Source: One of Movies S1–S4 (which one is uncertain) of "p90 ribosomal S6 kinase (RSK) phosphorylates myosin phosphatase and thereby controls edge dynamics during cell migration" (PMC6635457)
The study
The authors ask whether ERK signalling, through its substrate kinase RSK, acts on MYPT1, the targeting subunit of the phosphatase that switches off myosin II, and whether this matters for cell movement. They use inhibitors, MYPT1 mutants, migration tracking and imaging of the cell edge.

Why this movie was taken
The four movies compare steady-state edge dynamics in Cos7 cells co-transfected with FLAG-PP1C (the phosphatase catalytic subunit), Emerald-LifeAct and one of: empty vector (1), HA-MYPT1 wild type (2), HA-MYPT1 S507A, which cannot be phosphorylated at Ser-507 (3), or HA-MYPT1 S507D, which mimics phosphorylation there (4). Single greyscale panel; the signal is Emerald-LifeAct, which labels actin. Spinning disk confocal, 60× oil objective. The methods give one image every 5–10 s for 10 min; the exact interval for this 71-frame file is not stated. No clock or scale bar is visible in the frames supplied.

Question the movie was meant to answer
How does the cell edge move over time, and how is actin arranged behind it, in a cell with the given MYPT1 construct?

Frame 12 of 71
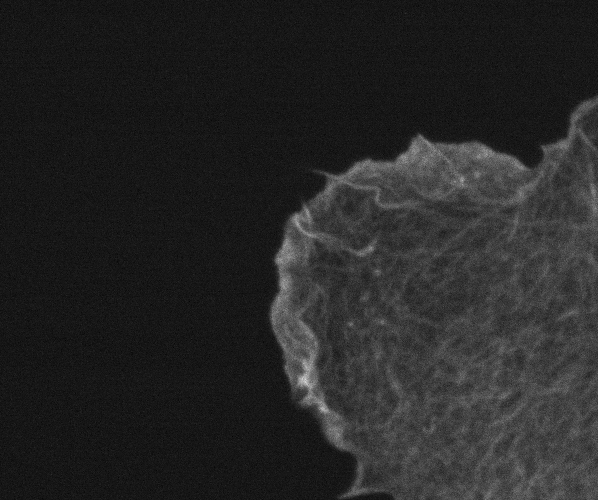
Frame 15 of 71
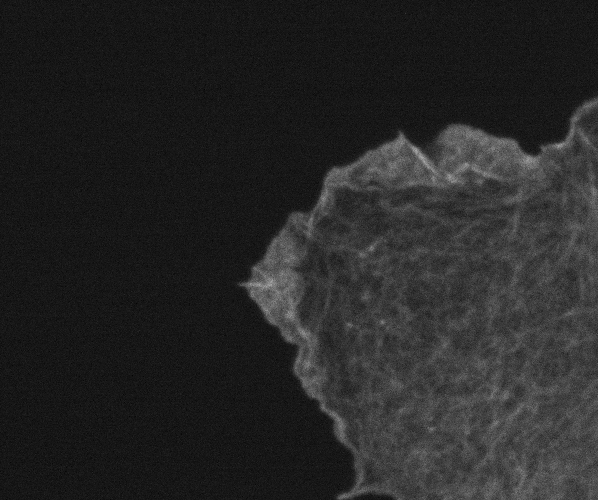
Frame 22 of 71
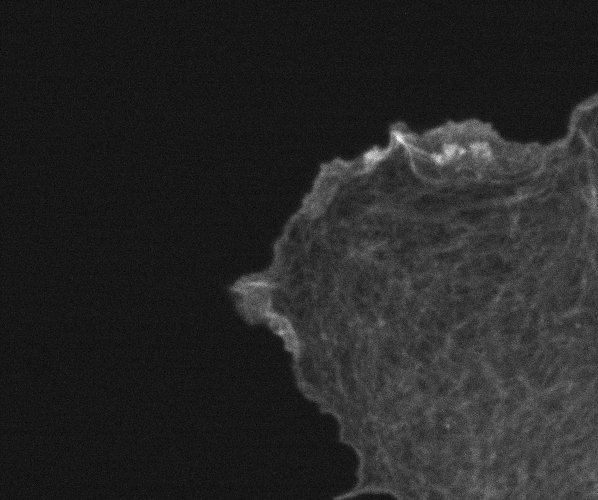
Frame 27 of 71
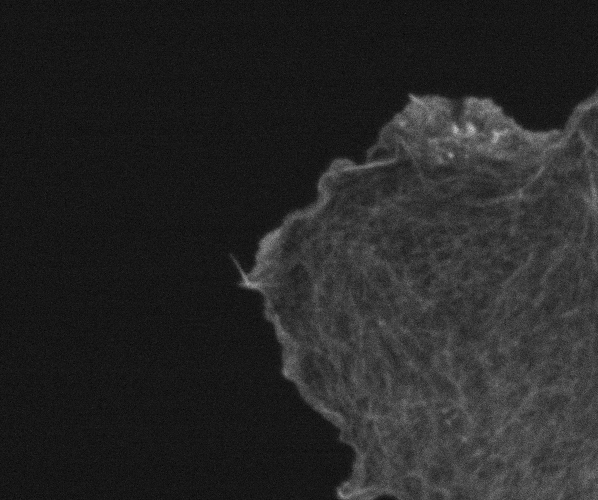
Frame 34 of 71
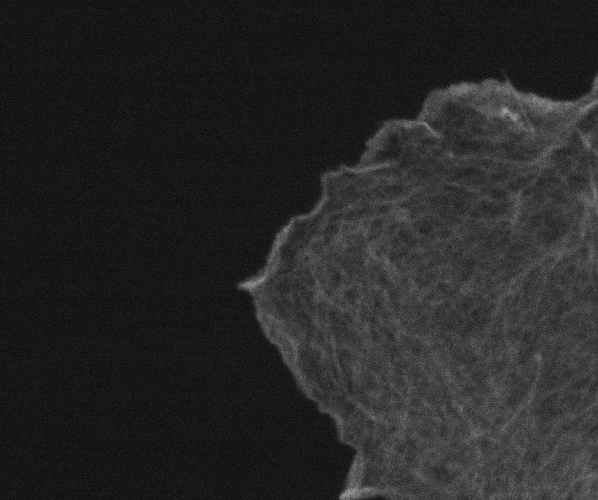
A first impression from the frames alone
Dense actin clusters build at microspike roots several frames before the surrounding sheet collapses. Seen: in frames 12-13 a single punctum brightens at the root of the new top microspike. By 15-17 the root has become a zigzag with clumps, by 19 there is a broad cluster, and by 21 the sheet has peeled back. The order repeats: by frame 37 a microspike ends in a bright punctum, by 39 this is a growing cluster while the sheet is still extended, and by 41-43 the sheet has folded and the cluster is a knot of rings. Known: ruffle folding can concentrate actin, and filopodial roots can be sites of branching or buckling. Inference: the root may be a mechanical or biochemical nucleus for collapse, because actin accumulates there before the edge retreats, so the clump is not only folded leftover membrane. Two sequences in one cell could be coincidence. The notes mention build-up before one collapse but do not identify the repeat.

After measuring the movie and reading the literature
Actin clumps at spike roots before edge folding
Bright actin clumps form at the inner ends of two spikes in one cell, but the edge directly above the clump fell back in only one of the two cases, and similar clumps lie between spikes in two other cells, so a spike-specific trigger of collapse is not supported while a short general lead of clumps over retreat remains unsettled.

Two tests the trigger idea needs cannot be run: there is no membrane or molecular marker, and no depth. A third, timing, came out ambiguous. What is seen is narrower than the first reader's claim.

In one cell, a bright dot appears at the inner end of a new microspike at frames 12-13 and a broad cluster follows by 19; near frame 37 another root dot grows into a knot by 43. The recording is stable. So clusters at roots are seen in 2 of 2 named events, but the edge directly above made a sustained retreat in only 1 of 2. In the first event the sheet that peels is to the left; the edge above dips by 13 pixels, recovers by frame 22 and keeps advancing. In the second, the cluster leads the local retreat by four to five frames, yet dots were present nearby beforehand, the left part of the sheet retreats first, and the fold sweeps into the cluster. The densest stage is followed by strong advance.

Two of three other movies have such clusters. In the probable vector cell they form a belt between spikes as well as at them. They are not enriched near projecting spikes (0.28 against 0.26; 0.11 against 0.11), though spikes inside the sheet were not counted.

Pooled timing does not settle the order. With a 10-pixel margin, clusters rise mainly after retreat in two of three cells. With a 25-pixel margin, which leaves out folds, clusters lead retreat by one to three frames in two of three cells (r about -0.15 and -0.11; null sd 0.061 and 0.036), but that band loses clusters when the sheet shrinks. An injected lead was recovered. In the probable vector cell, a belt also forms at frames 27-33 before the sheet narrows at 34-37. These results go against a simple dismissal.

The best reading, inferred, is that these are actin foci at the base of the lamellipodium during ordinary edge cycles, brightened by folding. Podosome-like dots, vesicle actin and ventral waves remain possible.

The paper pictures clusters in Figs 4A and 8A; the passages read discuss sheet expansion and edge speed. Supplementary Figs S3, S6 and S7 were read as legends only. The nearest opened paper, PMC2535565, describes accumulation at new adhesion sites at the sheet base during both advance and retraction. What would be new is a reproducible short lead of foci over retreat, independent of spikes; one cell per construct cannot establish it.

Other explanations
1. Folded ruffle as sole cause (about 10%): fits the left peel at 19-22 and frames 42-43, with lifted, blurred edges. Against: puncta at 13-19 and 37-39 lie under an extended sheet. Likely one component.
2. Microspike root as a specific nucleus for collapse (about 8%): for, event 2's 4-5-frame lead. Against, event 1 (1 of 2), retreat starting to the left, spikes without clusters, clusters away from spikes. Embedded spikes untested.
3. Ventral waves, podosome-like dots, or vesicle-associated actin (about 15% together): rings at 42-43 and dots left behind at 1-12 fit. Not separable with LifeAct in one plane.
4. Imaging artefact (about 2%): stable background, interior and registration argue against it.

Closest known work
Nearest: PMC2535565 (opened passages): phase-dense material accumulates at nascent adhesion sites, actin flow slows and the lamellipodium/lamellum boundary advances; new adhesions form in both advance and retraction. Same: local accumulation at the sheet base. Different: phase contrast with adhesion imaging, no LifeAct clusters at spike roots. Left as new: only the possible short lead of foci over local retreat, unsettled here.
PMC4167701 (opened passages): filopodia shaft adhesions mature through lamellipodium cycles; cites that retraction is initiated by actomyosin behind the transition zone. Different: beta3 integrin, maturation not collapse.
PMC3705140 (opened passages): in growth-cone fold collapse actin bundles fold and accumulate at the margin after initial lamellipodium retraction. Different: neuronal, opposite order to the proposed lead.
PMC2639383 (opened passages): dynamic Arp2/3 and actin patches in filopodia that did not become larger protrusions. Different: no collapse.
PMC3206032 (opened passages): ventral F-actin spots and waves, independent of the cell edge.
PMC7296148 (abstract only): actin bundles drift and collide in the back-flowing lamellipodium.

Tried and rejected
A first kymograph script returned nothing and was rewritten. Fixed-band cross-correlation gave the strongest negative values at lags -1 to -3 (retreat first), but the band can include folded edge. A 25-px margin moved the lead to clusters first in other1 and other4, but that band loses clusters when the sheet shrinks; neither is decisive. No substrate-fixed measure across all cells was run. Event-triggered averages have no null, and columns are not independent (397-719 columns over 28-35 frames), so they are descriptive. Spike proximity used projecting spikes only. 'Occupied fraction' (0.85-0.99, even in other3) was rejected as uninformative. A peak value for the frame-11 spike used a misplaced coordinate and was dropped. The search covered titles and abstracts of open papers; it returned nothing on intrapodia.

